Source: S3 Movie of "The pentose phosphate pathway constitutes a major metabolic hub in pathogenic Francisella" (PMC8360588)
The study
The authors inactivate each of the four genes of this sugar pathway (tktA, rpiA, rpe, talA) in the intracellular bacterium F. novicida and follow the mutants in culture medium, in macrophages and in flies, with proteomics and metabolomics.

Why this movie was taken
It belongs to a set of five time-lapse movies, one each for wild type and the four mutants; this one is the rpe mutant (a transposon insertion; rpe encodes ribulose phosphate 3-epimerase). Mouse J774.1 macrophage-like cells with red nuclei (mKate2) were infected for 1 h (100 bacteria per cell) with bacteria that constitutively express GFP (green), then washed and kept in high-glucose medium with gentamicin against extracellular bacteria. Single panel, red and green fluorescence over the grey phase image (IncuCyte S3, 20X objective). One image every 20 min; printed clock (hours:minutes) from 00:00, after washing, to 48:00. Scale bar 200 µm.

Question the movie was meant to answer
Does the amount of green bacterial signal in the macrophages change over 48 h, when, and in how many cells, and what happens to the number of macrophages?

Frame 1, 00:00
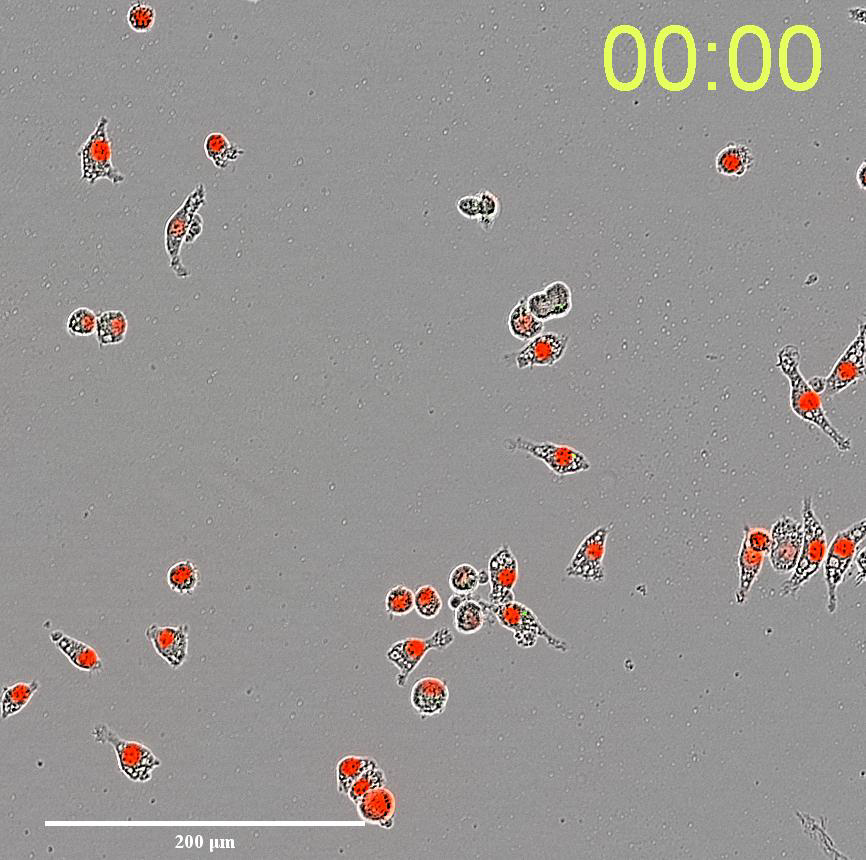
Macrophages of the J774.1 line have just taken up *Francisella novicida*, and the infection is at its starting point. In work on wild-type *Francisella*, the phagocytosed bacteria break out of the phagosome within hours and multiply in the cytosol, and the host cell often dies later, partly through inflammasome activation. Growth there depends on turning host nutrients into nucleotides, amino acids and cell envelope. Rpe interconverts ribulose-5-phosphate and xylulose-5-phosphate, linking pentoses to glycolytic sugars, so this mutant tests whether intracellular growth needs that step. Because gentamicin enters cells poorly and kills mainly outside bacteria, rising GFP within macrophages would mean bacterial multiplication there.

At present the bacterial load is very low: GFP appears only as tiny specks in a few macrophages, such as one beside the nucleus of a spindle-shaped cell. Cells without visible signal may still hold one or two bacteria too dim to detect at this magnification. The macrophages are sparse, roughly three to four dozen, and most have mKate2-bright nuclei. Many are spread with processes and full of vesicles, as active phagocytes usually are. Others are round, perhaps loosely attached, preparing to divide or stressed, and a few with faint or no mKate2 may express it weakly or be dying.

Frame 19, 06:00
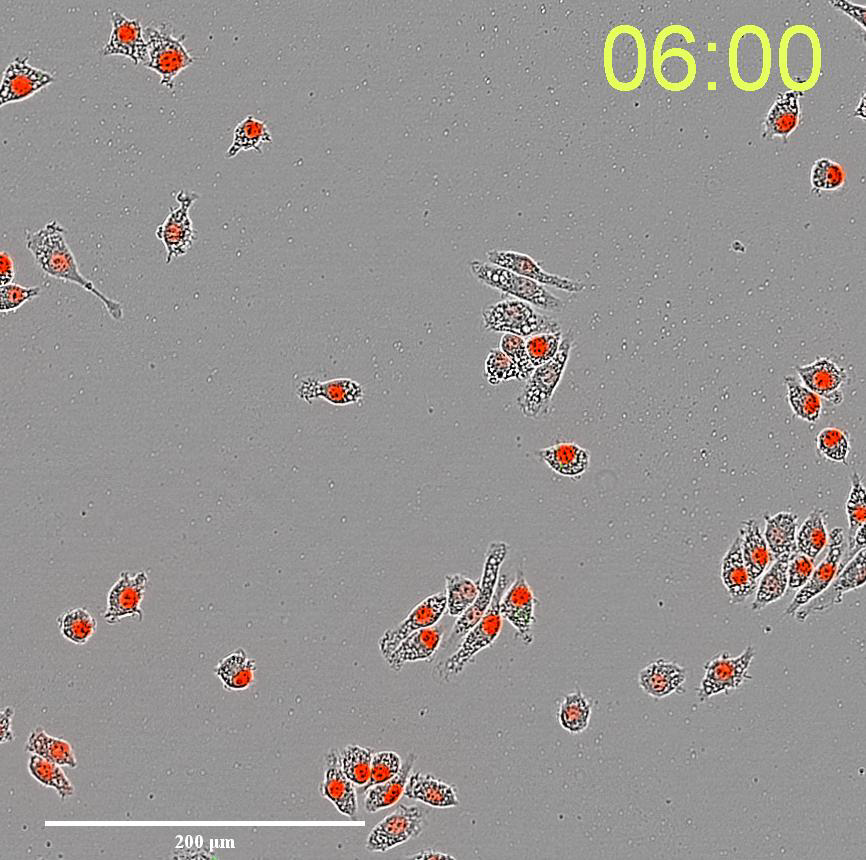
The macrophages are recovering and proliferating, while the rpe mutant shows no sign of multiplying inside them. Many rounded cells have flattened and spread, and the count has risen from about 40 to the mid-50s, though migration across the field edges may contribute. Division clearly does: in the cluster near the right edge, one macrophage rounded up at 04:00 with mKate2 spread through its enlarged body, as expected when the nuclear envelope opens in mitosis, and smaller nucleated cells lay there an hour later.

GFP stays confined to specks in very few cells, notably an isolated central macrophage and one in the lower central group. Their specks shift and flicker without a sustained rise, suggesting bacteria that persist without net growth, though slow replication below detection remains possible. No macrophage visibly lyses.

The earlier suggestion that cells with faint mKate2 might be dying is weakened: the faint, rounded pair in the central group became well-spread cells, so weak expression fits better.

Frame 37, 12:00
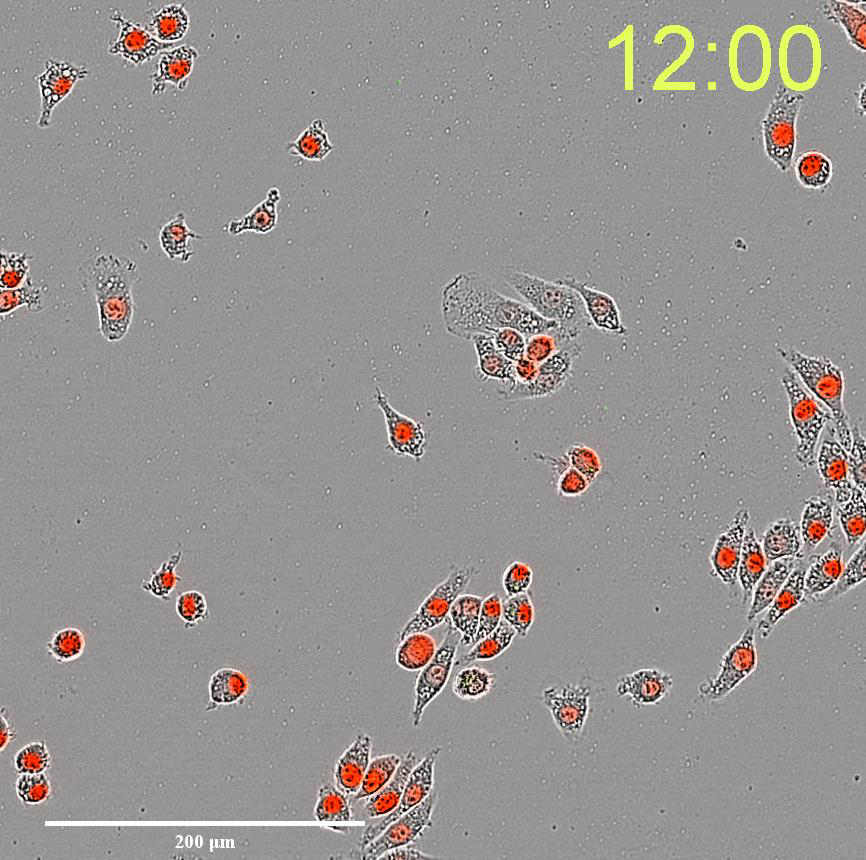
The macrophages keep cycling and still outpace the rpe mutant. Their number has risen from the mid-50s to roughly 60-65, and several divisions are visible. The elongated cell at lower left pinches in two at 11:00 and lies as two daughters by 12:00, and the isolated cell between the central clusters becomes a joined pair. In the lower central group, one macrophage is now swollen and round with mKate2 spread through its body, probably in mitosis.

Bacterial load stays low, but it passes through host division. The rightmost cell of that group, which carried a few GFP specks at 06:00, is round in mitosis with its specks at 07:40 and two rounded daughters at 08:00. Specks show again in the upper daughter from 09:00 to 11:20 and faintly in the lower one at 12:00. Both therefore probably inherited bacteria, which persist without visible net growth.

The one new candidate is a rounded, weakly mKate2-positive macrophage below the group, first seen at 12:00 with several GFP specks. It may be a loosely attached cell that drifted in, so it does not demonstrate growth. No lysis is evident.

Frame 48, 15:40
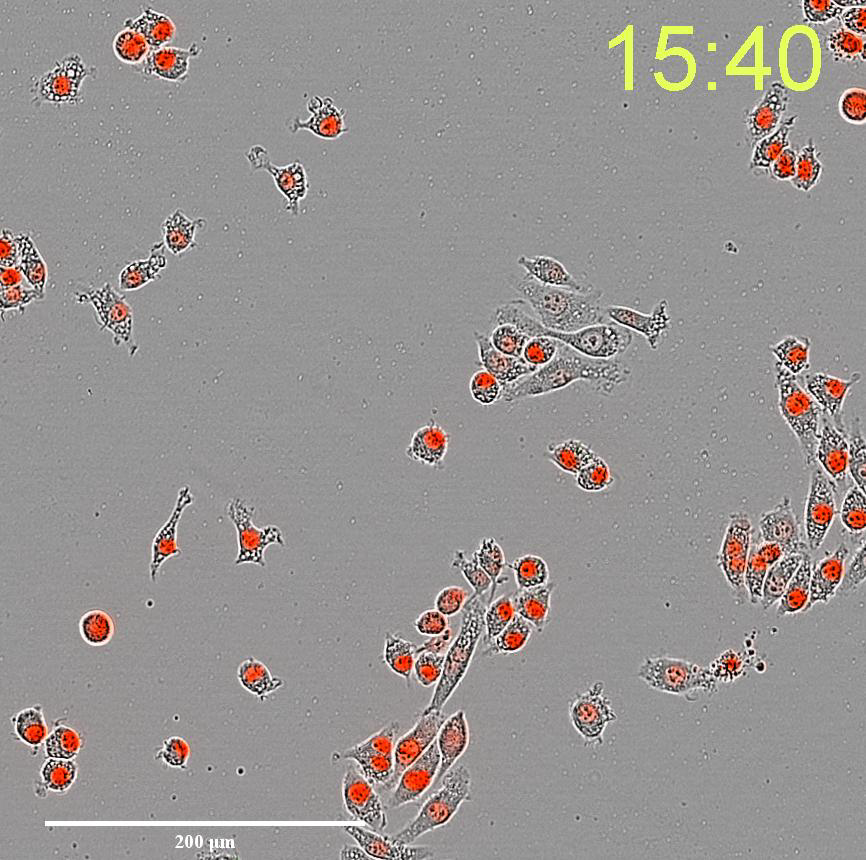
The macrophages are in a wave of division, while the rpe mutant persists at very low level without detectable growth, and one cell now dies. The macrophage number reaches roughly 75, again with some exchange across the field edges. The swollen macrophage in the lower central group had split by 12:40, confirming mitosis, and near the upper right edge two cells divide to leave four. The isolated cell at lower left divides around 14:00, and its daughters crawl apart.

The GFP-speckled round macrophage was indeed loosely attached: it drifts upward through the field and is gone by 14:00. The round upper cell at the right of the lower central group, daughter of a GFP-carrying macrophage, still holds faint specks at 15:00-15:20, and a trace shows in the central pair at 14:00 and 15:00.

The elongated macrophage just below the right-hand cluster rounds up by 13:20, then shrinks and breaks into condensed bodies with compacted mKate2, an apoptosis-like death. Because it shows no GFP beforehand, a heavy bacterial burden is an unlikely cause. A failed mitosis or ordinary culture turnover is more plausible, though a response to a few undetected bacteria cannot be excluded.

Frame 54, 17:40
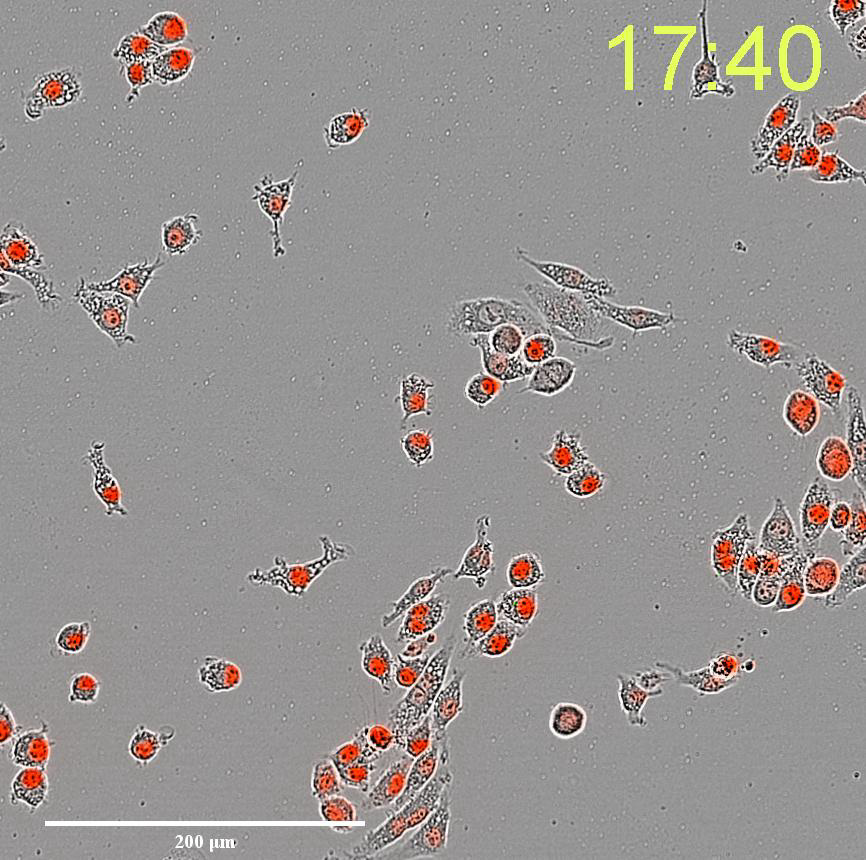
The macrophages keep proliferating, and a few *rpe* mutant bacteria persist inside them at the detection limit. The macrophage count is now about 80-85, roughly double the start in under 18 h, though edge traffic contributes. The isolated central cell shows how fast mitosis runs: it is round with mKate2 spread through it at 16:20, pinching at 16:40 and two daughters by 17:00. The round cell at lower left splits by 16:20, and cells in the lower central group also divide. At 17:40 several rounded cells along the right-hand cluster appear to be entering mitosis.

The macrophage beside the apoptotic cell divides around 17:00, so that death did not spread to its neighbour. One daughter now touches the condensed remains, perhaps beginning to engulf them, but uptake is not shown.

Both daughters of the macrophage that carried GFP at 06:00 still show faint specks, the upper one at 16:00-16:20 and the lower one at 17:40. Nearly 18 h after washing these specks are no brighter, so the bacteria survive but do not visibly multiply. No new death is clear.

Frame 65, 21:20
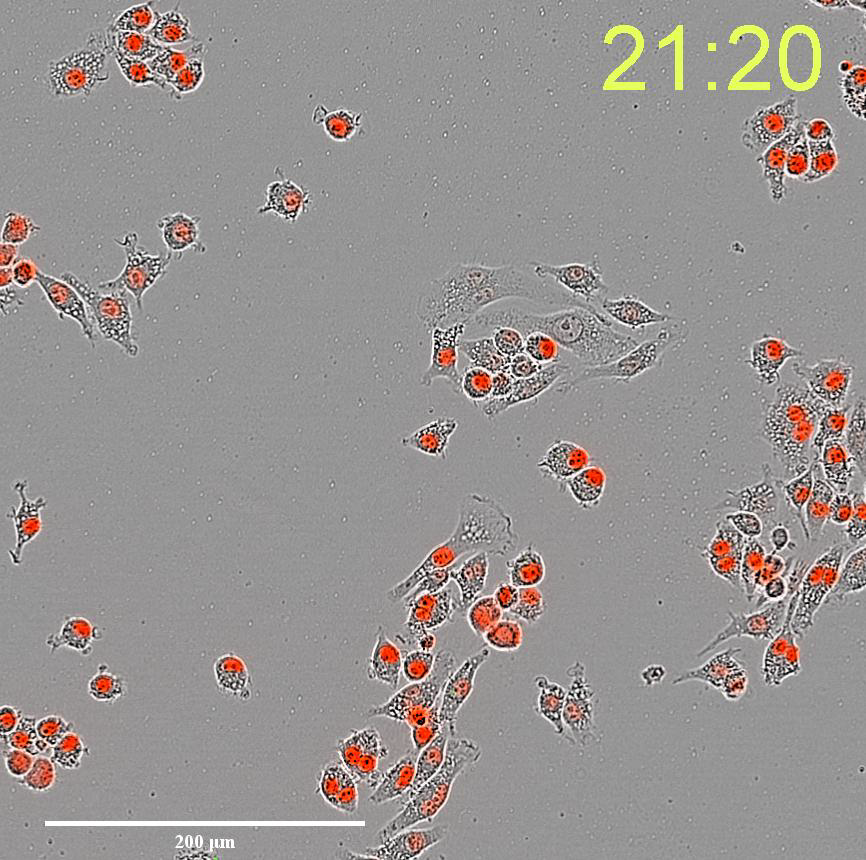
The macrophages continue to divide and gather into clusters, while a few of them hold small, stable numbers of *rpe* mutant bacteria. The macrophage count is now roughly 90-95. From 18:40 an elongated, weakly mKate2-positive macrophage in the lower central group carries one GFP speck that shifts around its nucleus without growing. A similar speck lay free beside this cell at 18:00, so late uptake is a guess. The round upper cell of that group, from the lineage labelled since 00:00, also shows faint specks at 20:00-21:00.

The round, weakly mKate2-positive cell at lower right has split by 18:00 and its daughters spread. In the lower central group, one cell is round with diffuse mKate2 at 20:00 and two daughters by 20:40, while a neighbour is in probable mitosis at 21:20.

In the right-hand cluster, the upper of the rounded cells pinches into two bodies at 18:00, yet by 19:00 it is one broad cell with two adjacent nuclei, still paired at 21:20. Cytokinesis probably failed or reversed, although tightly apposed daughters could look similar.

The apoptotic remains stay with the neighbouring macrophage as it moves, which strengthens the case for engulfment. A few cells with dark, compacted mKate2 in the right-hand and lower central clusters may be dying, without visible GFP.

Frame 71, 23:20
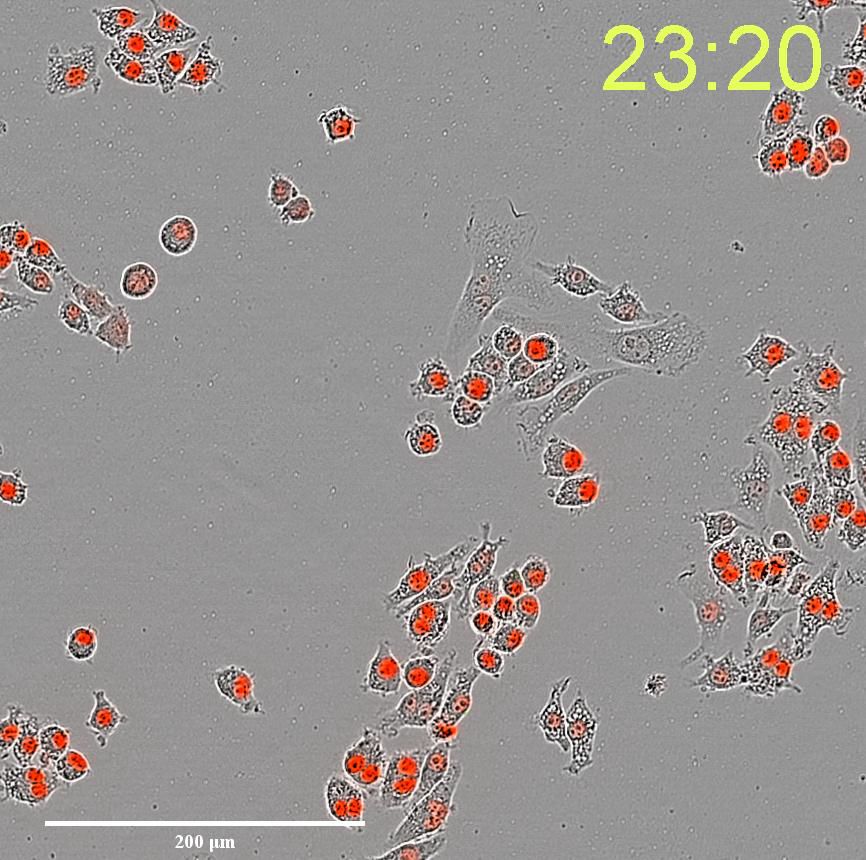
The macrophages keep cycling through a broad wave of mitosis, and *rpe* mutant bacteria are carried along in very small numbers. The macrophage count is now roughly 100, allowing for edge traffic. In the lower central group, the probable mitosis noted at 21:20 is confirmed: two swollen cells with diffuse mKate2 split by 22:00. The round cell above them, which still shows faint GFP at 21:40, is in mitosis at 22:00 and pinching at 22:20, leaving a knot of small rounded cells. Bacterial carriage does not stop division, which would share any survivors between the daughters. The lone cell at upper left rounds up by 22:40, pinches at 23:00 and is two daughters by 23:20. A round cell at upper right also divides, and two well-spread cells in the left group have rounded up, probably entering mitosis.

The paired nuclei in the right-hand cluster stay together, supporting a binucleate cell without excluding tightly apposed daughters. Several other macrophages also appear binucleate, so incomplete cytokinesis may be common in this line.

No new lysis is clear. The speck in the elongated, weakly mKate2-positive macrophage is seen at 22:00 and no larger. Nearly a day after uptake, these hosts show persistence rather than a growing burden.

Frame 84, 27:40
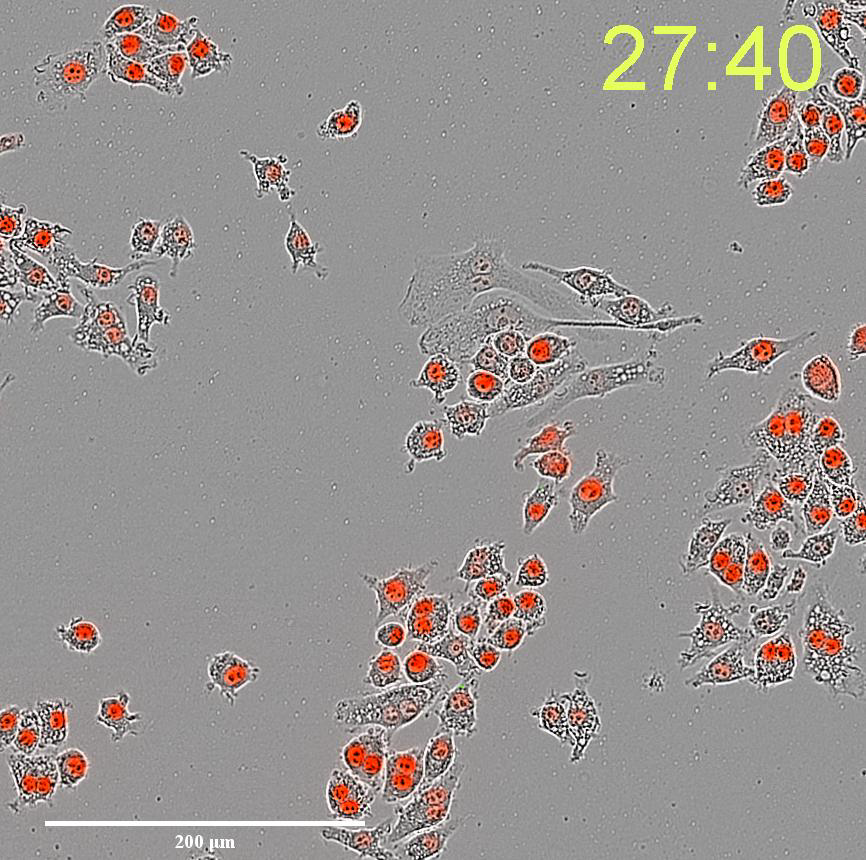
The macrophages keep dividing and dispersing, and at least two of them carry *rpe* mutant bacteria that neither grow nor disappear. The macrophage count is now about 105-115, including edge traffic. The elongated, weakly mKate2-positive cell of the lower central group keeps its GFP speck from 24:00 to 27:40, mostly in the process above its nucleus. A small cell from the knot, daughter of the GFP-carrying macrophage that divided at 22:20, shows faint specks from 24:20. It crawls up to join the central pair by 27:40, so a migrating host moves its bacteria to a new neighbourhood. A steady speck over almost 4 h means survival without visible multiplication.

The two rounded cells beside the left group have divided and spread among their neighbours, confirming mitosis. In the central pair, the upper cell has swollen with mKate2 throughout its body by 27:00 and is two daughters by 27:40. Another cell above the right-hand cluster is in probable mitosis at 27:40.

The paired nuclei there still share one broad cell, strengthening the binucleate reading. A dark, compacted neighbour lower in that cluster loses most of its mKate2 signal after 24:00, leaving small shrunken bodies: probably a death, but without visible GFP.

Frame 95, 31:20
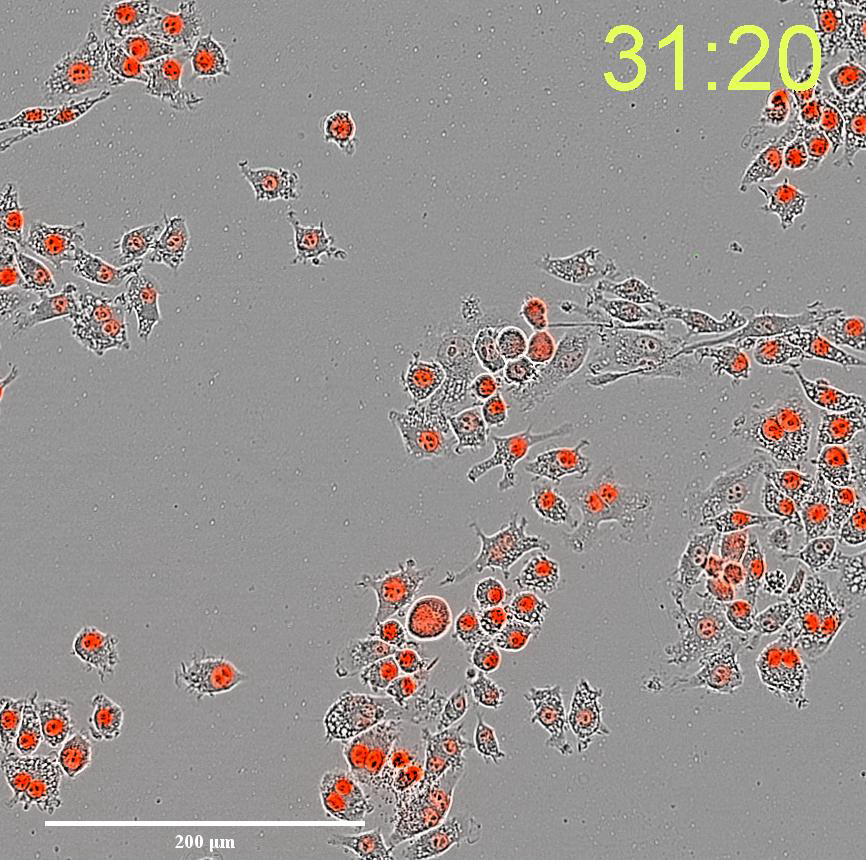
The macrophages show directly how binucleate cells arise, and a host carrying *rpe* mutant bacteria itself divides abnormally. The spread cell beside the central pair rounds up with diffuse mKate2 at 28:20, flattens again without separating by 29:00, and holds two mKate2-bright nuclei by 30:00. They remain in one broad cell at 31:20, so nuclear division was completed but cytokinesis probably failed.

The elongated, weakly mKate2-positive macrophage of the lower central group keeps its GFP speck until 29:20, rounds up at 30:00 and lies as three small cells at 30:20. No speck is detectable in them afterwards, so the bacteria may have been shared out, dimmed or lost.

Binucleate cells re-enter mitosis: a pale one in the lower central group swells at 28:20 and gives about four bodies at 28:40, and another is a huge sphere with diffuse mKate2 at 31:20. In the lower right-hand cluster, a giant sphere at 31:00 gives several small mKate2-positive bodies by 31:20, probably a multipolar division, expected with extra centrosomes. Ordinary divisions continue above that cluster, by 28:20 and 30:20.

The count is about 115-125, including edge traffic. A few compacted cells may be dying without visible bacteria.

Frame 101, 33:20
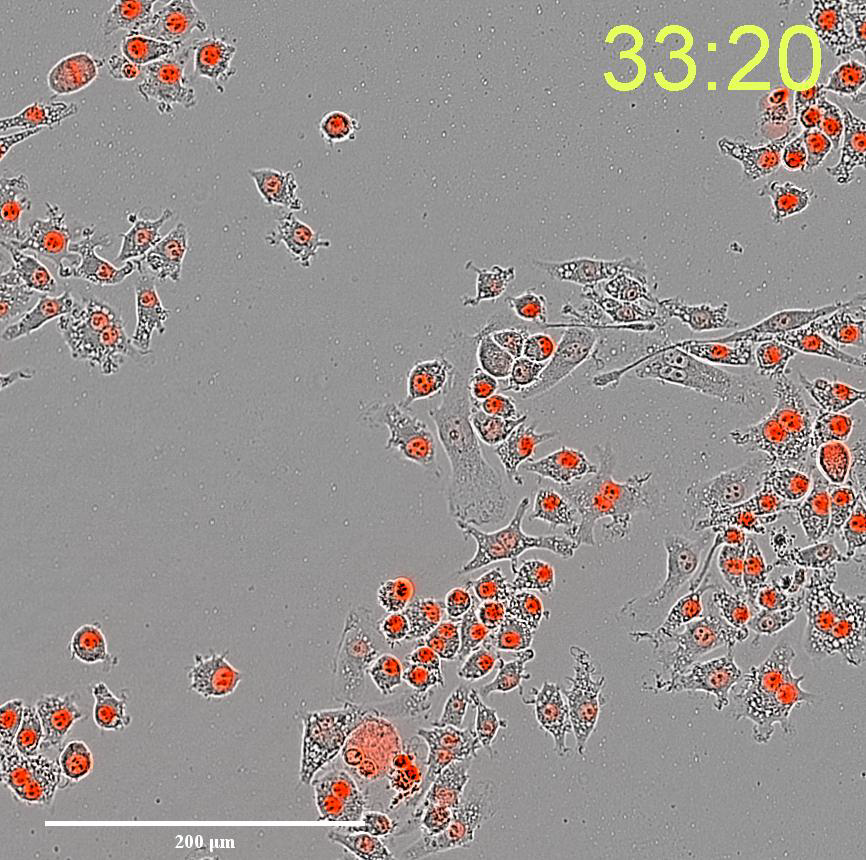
The binucleate macrophages are re-entering mitosis and yielding viable daughters, while the *rpe* mutant falls to the edge of detection: only the macrophage that crawled up beside the central binucleate cell shows a faint speck, at 31:40. The giant sphere in the lower central group breaks into several mKate2-positive bodies by 31:40, and these settle among a larger knot of small nucleated cells. The small bodies in the right-hand cluster separate and spread as intact cells by 32:20, so division, probably multipolar, now fits better than fragmentation.

At 33:20 the binucleate cell at upper left has rounded up with diffuse mKate2, probably in mitosis. Another at the bottom of the lower central group has swollen with diffuse mKate2; its internal bodies leave mitosis less certain than abnormal swelling. An ordinary division nearby finishes by 32:20.

The count is about 120-130, including edge traffic. Beside the swollen cell, mKate2 is clumped into dark, compact bodies, and shrunken remains persist in the right-hand cluster. These look like scattered deaths without visible bacteria, far outpaced by division.

